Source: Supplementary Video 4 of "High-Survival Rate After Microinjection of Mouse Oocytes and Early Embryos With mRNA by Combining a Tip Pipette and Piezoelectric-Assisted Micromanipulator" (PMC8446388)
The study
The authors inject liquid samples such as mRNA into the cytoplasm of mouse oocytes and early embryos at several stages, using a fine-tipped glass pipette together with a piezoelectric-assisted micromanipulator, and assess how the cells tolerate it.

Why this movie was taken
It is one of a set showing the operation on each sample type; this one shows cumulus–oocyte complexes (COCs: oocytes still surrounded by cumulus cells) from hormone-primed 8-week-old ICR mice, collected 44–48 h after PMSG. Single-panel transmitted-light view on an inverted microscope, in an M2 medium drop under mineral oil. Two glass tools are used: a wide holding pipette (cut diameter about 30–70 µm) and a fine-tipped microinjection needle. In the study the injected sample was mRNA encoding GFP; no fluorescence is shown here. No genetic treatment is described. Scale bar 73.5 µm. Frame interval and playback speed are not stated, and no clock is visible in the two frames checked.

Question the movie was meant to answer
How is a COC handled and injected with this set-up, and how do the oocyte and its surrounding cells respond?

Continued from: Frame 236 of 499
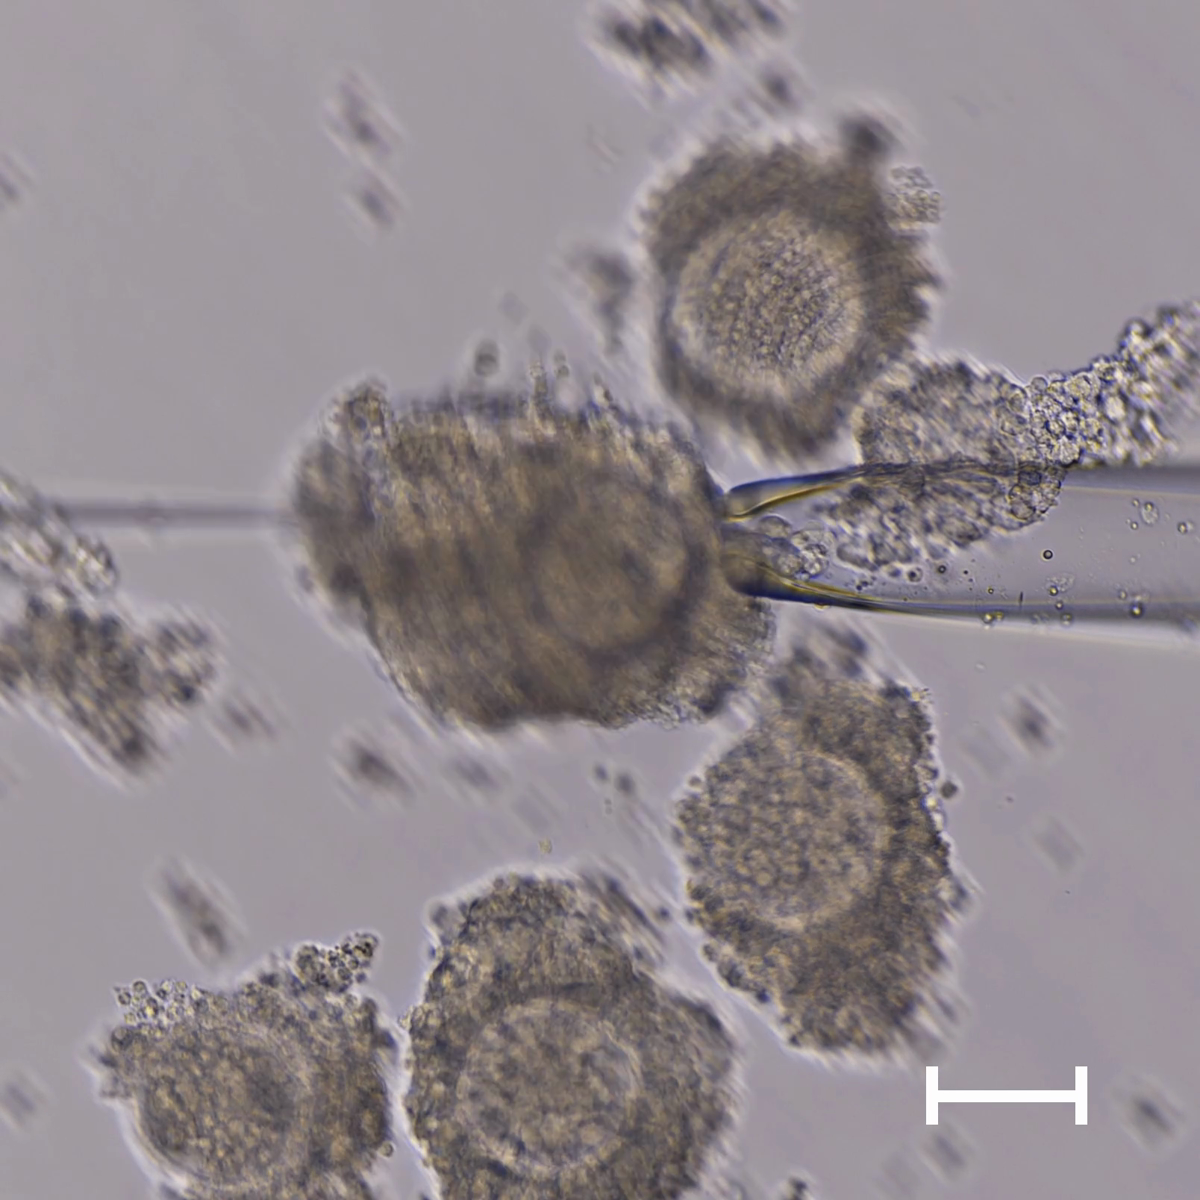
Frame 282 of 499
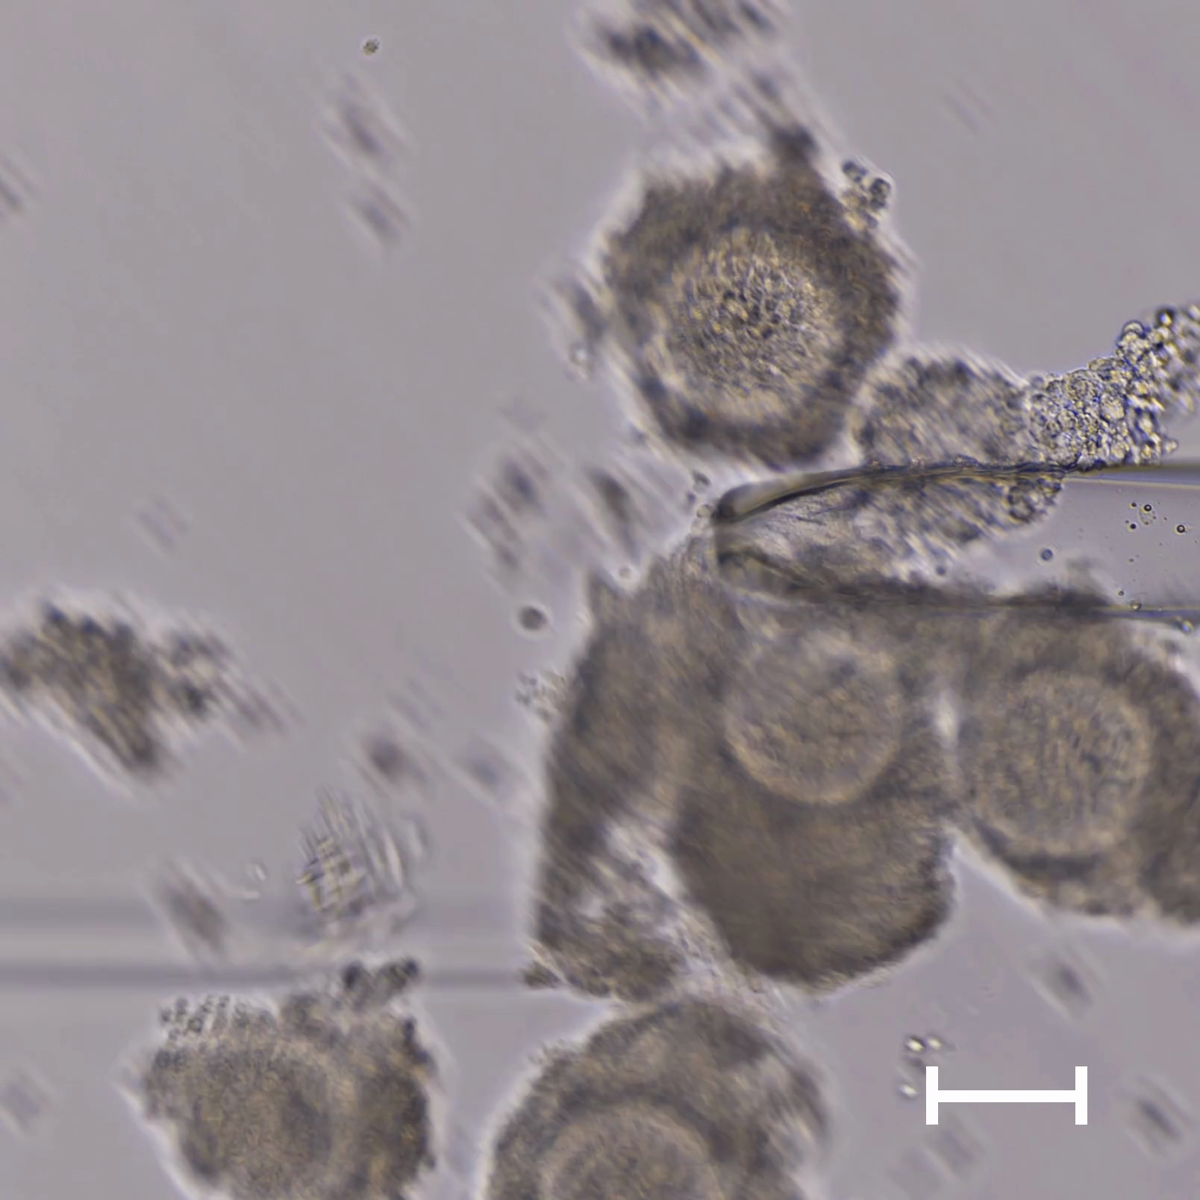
This is probably another injection, and the oocyte again gives way before it recovers. It stays round at the mouth while the needle meets the coat, then narrows along the needle axis from about 71 to 62 µm as loose cells on the shaft move closer. The coat's outer surface shifts only about 20 µm, so the tip has probably passed through the cumulus to load the zona, although those cells remain an imperfect depth marker.

The oocyte then begins to round up while the shaft barely moves, as expected if puncture or slow cortical relaxation relieves the load, and is nearly its original width once the needle is out. A dark spot near its centre lies slightly off the needle axis and remains after the shaft has withdrawn, so it is not the tip; it could be an out-of-focus nucleus or overlying cumulus. Delivery remains unproven.

Finally, the shaft swings aside and the complex is swept off the pipette, pushing its neighbour along. Part of the cumulus is pulled into a lobe, opening a gap, but the oocyte appears round and uncollapsed. The outer coat therefore takes most of the visible damage.

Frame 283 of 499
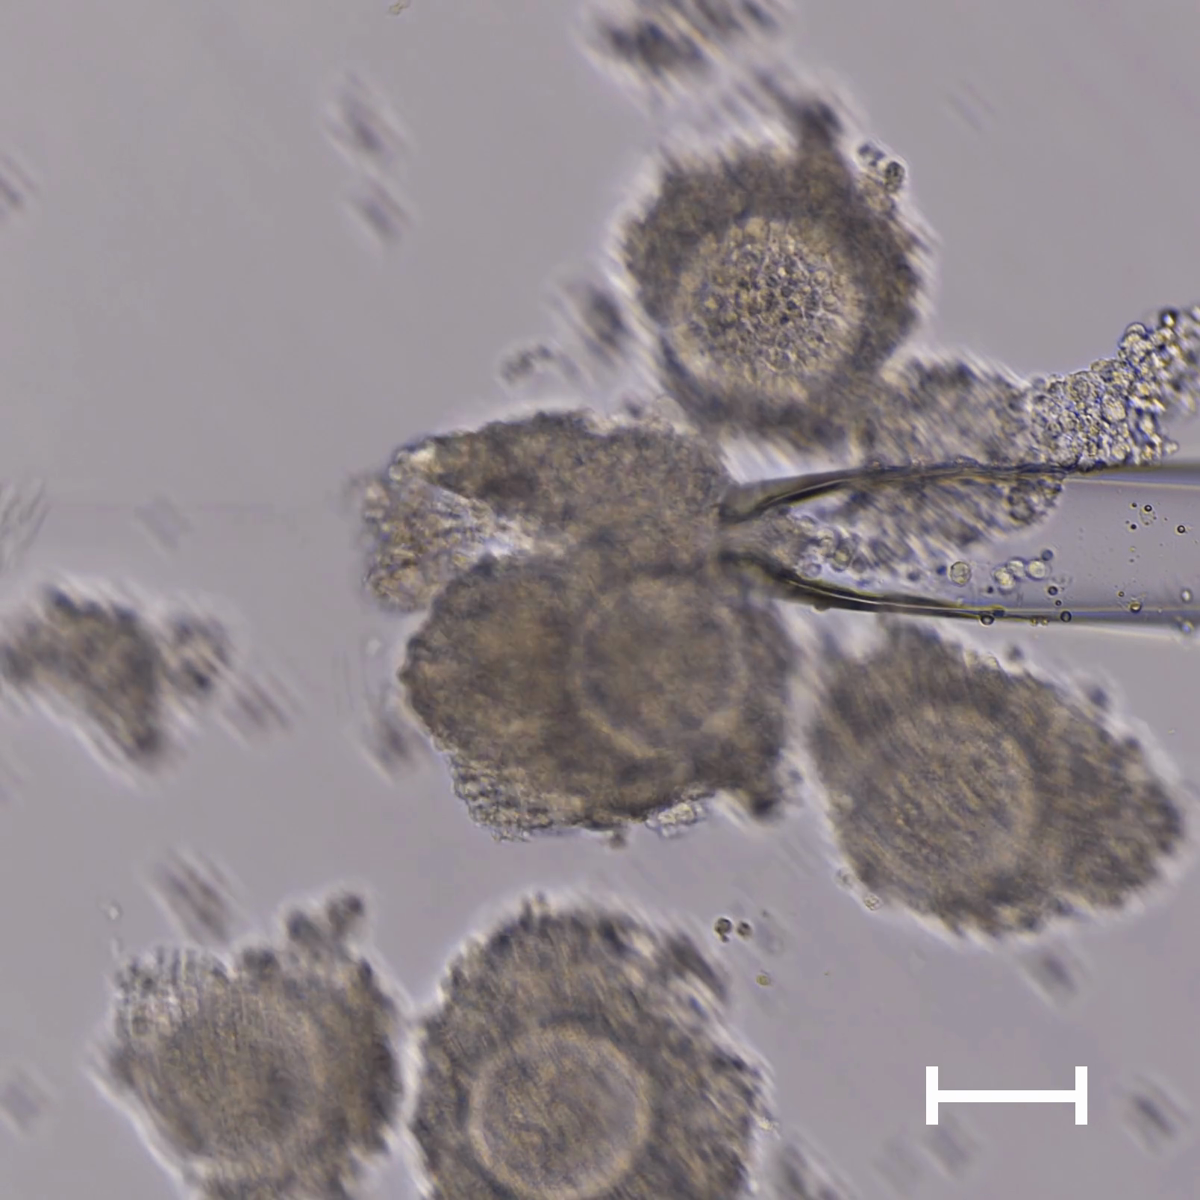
The cumulus coat acts as a tether for the treated complex, which swings back around the pipette mouth instead of drifting away. My earlier statement that it was swept off was too strong, because stretched cumulus already reached the mouth then and now forms a neck running into it. In one fast step the oocyte travels about 80 µm, and the thick part of the coat turns from below it to the needle-facing side. The lobe and its gap turn with them, so the complex probably pivots nearly as a unit, pulled by suction, the needle or both. More rounded cumulus cells lie inside the pipette, which supports inward flow.

The neighbour on its flank parts without visible bridging strands, again showing weak coat-to-coat adhesion. The treated oocyte stays round, though coat and defocus blur its edge. It has not collapsed, but membrane resealing cannot be judged. The needle tip is not resolved, and nothing shows another injection.

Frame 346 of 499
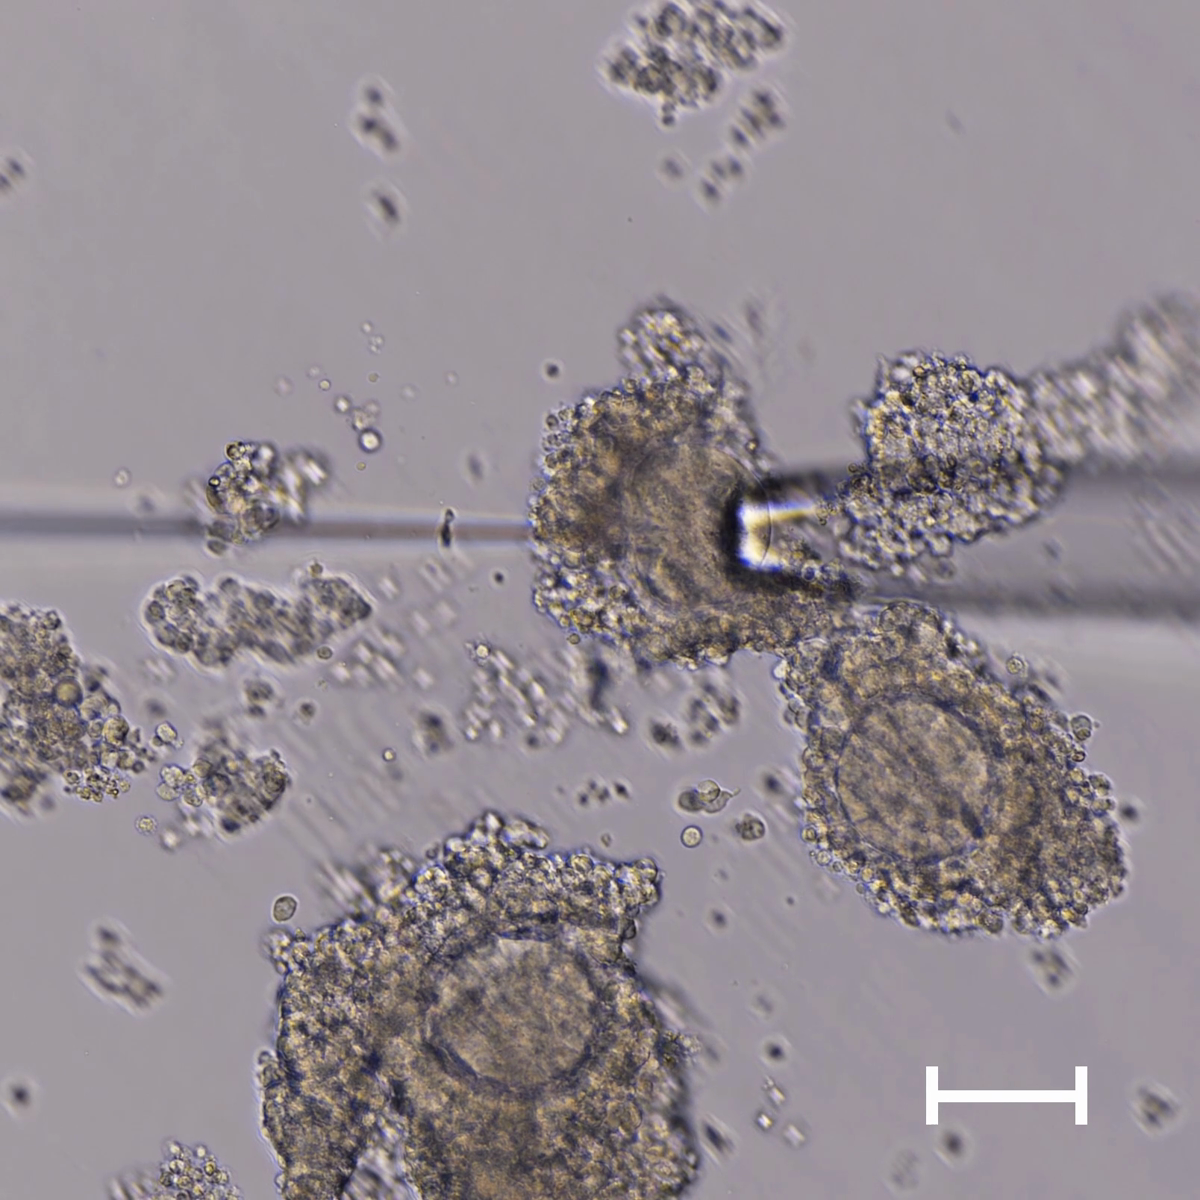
A different complex is now loaded, and a first push begins. The treated complex is swept from the pipette and settles below, where its split coat identifies it; its oocyte is round within a clear zona, with no sign of collapse. The tufted upper neighbour is then drawn to the mouth, moves about 130 µm away as loose cumulus cells stream around it, and is recaptured with its tuft turned upward. Release and renewed suction, helped by the needle, probably reorient it, while the coat's core holds together.

A slow push follows. The oocyte starts round beside the mouth. The coat's outer surface shifts roughly 15 µm toward the pipette, while both edges of the oocyte move about 20–25 µm, so it keeps its width of about 67 µm and travels as a unit. Its sharp far edge comes to lie across the out-of-focus mouth and its wall, so the oocyte is probably sliding above or below the pipette rather than being braced against it. Without that support, the push displaces the cell instead of denting the zona. The tip is hidden, so puncture and delivery remain unproven.

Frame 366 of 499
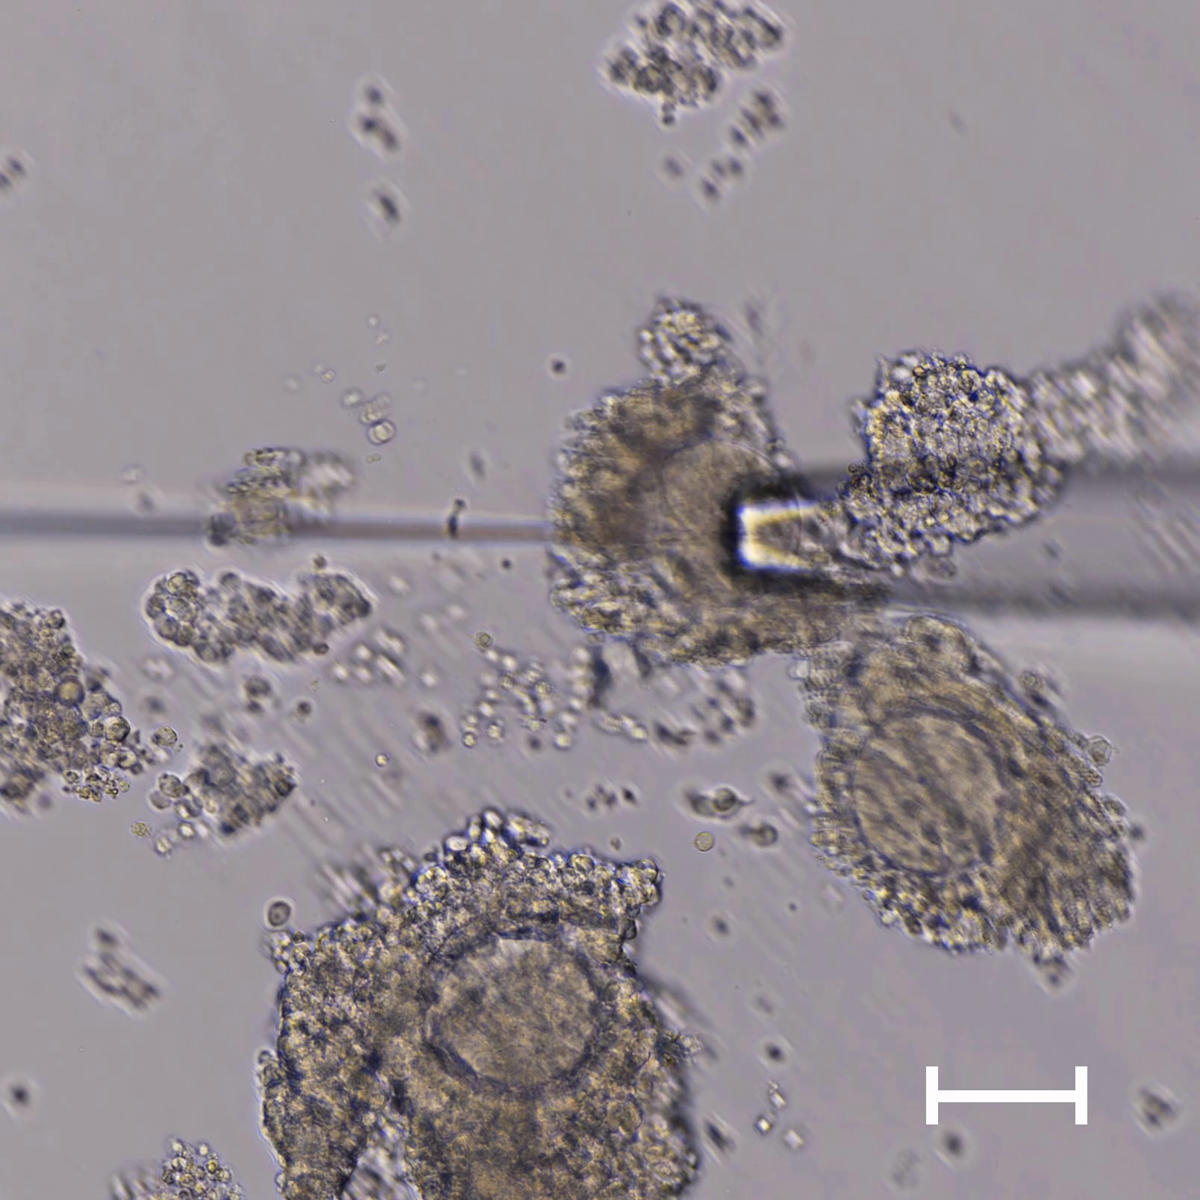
The push still moves the held oocyte more than it deforms it. Its needle-facing edge advances roughly 15 µm and its far edge about 14 µm farther across the mouth, so the cell narrows by less than about 5 µm. Advance is slow at first and fastest near the end. The far edge overlaps the wall as well as the mouth, which supports the idea that the oocyte slides over the pipette and is poorly braced. Coat, zona and cortex probably still carry the load together: the coat's outer surface and upper tuft follow by about 10 µm, and no deep notch or rebound appears, unlike in earlier attempts. A thin line continuing the shaft now reaches over the oocyte's near margin, so the tip may lie above, below or within it; puncture and delivery remain unproven. The dark particle on the shaft moves only about 6 µm, a poor depth marker.

The complex touching the held coat slides about 10 µm the same way, mostly at the end, its oocyte still round. Nearby free cells shift too, while the split-coat complex farther away stays put. Contact between coats probably transmits some of the push, but local flow or unseen matrix strands could contribute.

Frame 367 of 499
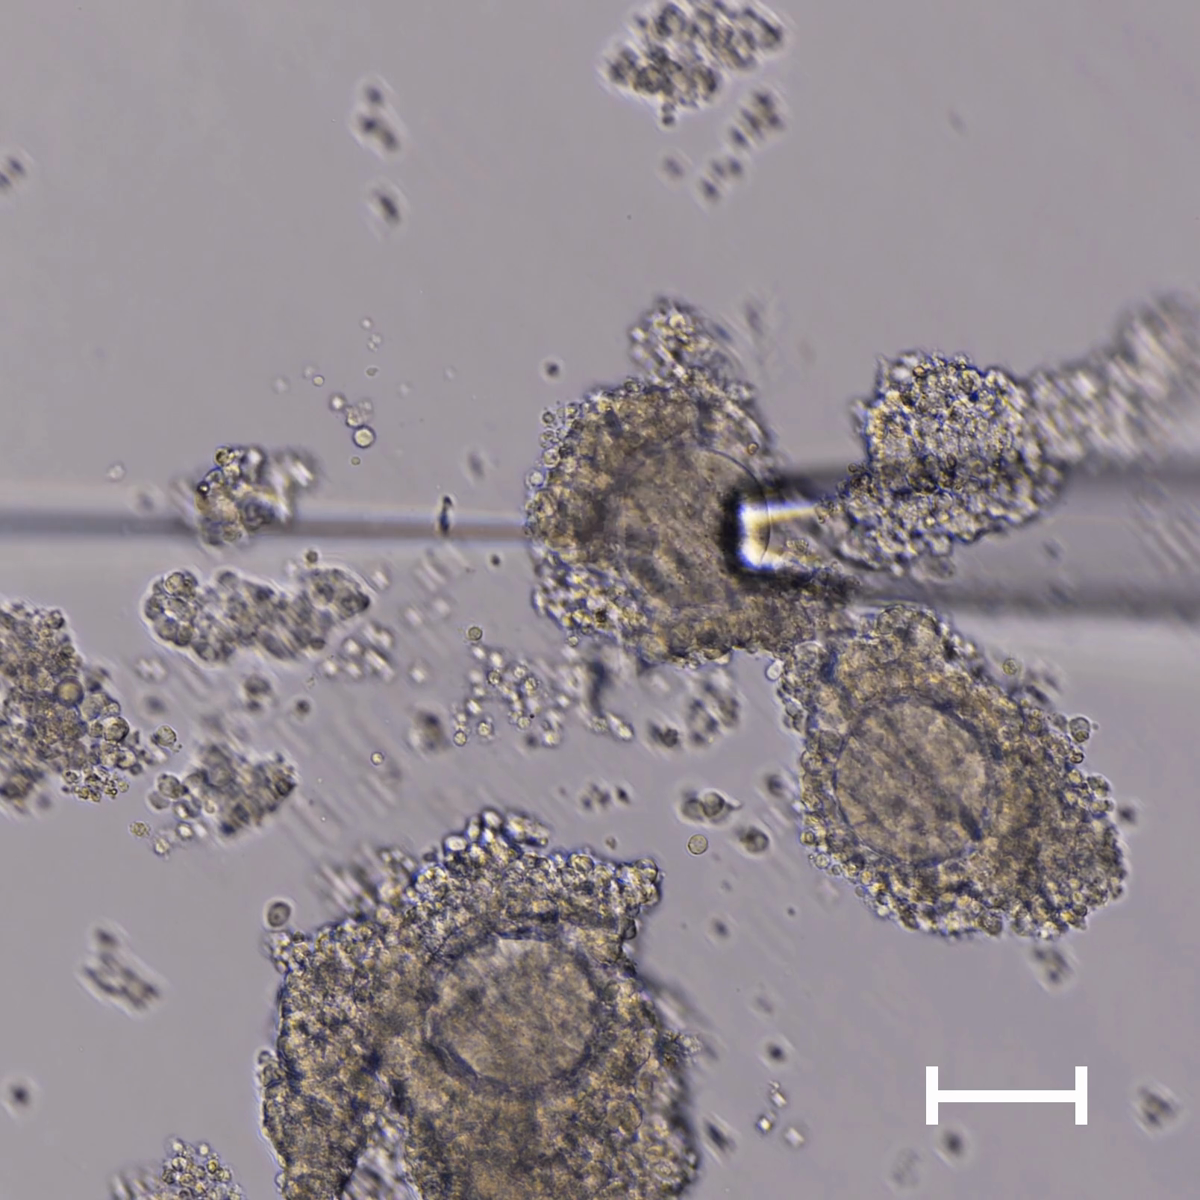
The held oocyte slides back as the push is released. In one fast step its needle-facing edge returns outward by roughly 15–20 µm and its far edge draws back across the pipette mouth by about 14 µm, so the cell moves mostly as a unit and widens only by about 5 µm. The coat's outer surface follows by about 10 µm. The dark particle on the shaft moves back about 7 µm, so needle withdrawal probably explains the movement better than puncture, with stretched coat and packed cumulus cells pulling the oocyte back elastically. Eased suction could contribute. Puncture and delivery stay unproven, and the oocyte shows no visible leak or collapse.

The touching neighbour also reverses by about 10 µm, its oocyte round. Free cells near the shaft, without visible contact with the coat, shift outward too, which strengthens the case for local flow or unseen matrix strands alongside coat contact. The split-coat complex stays still.

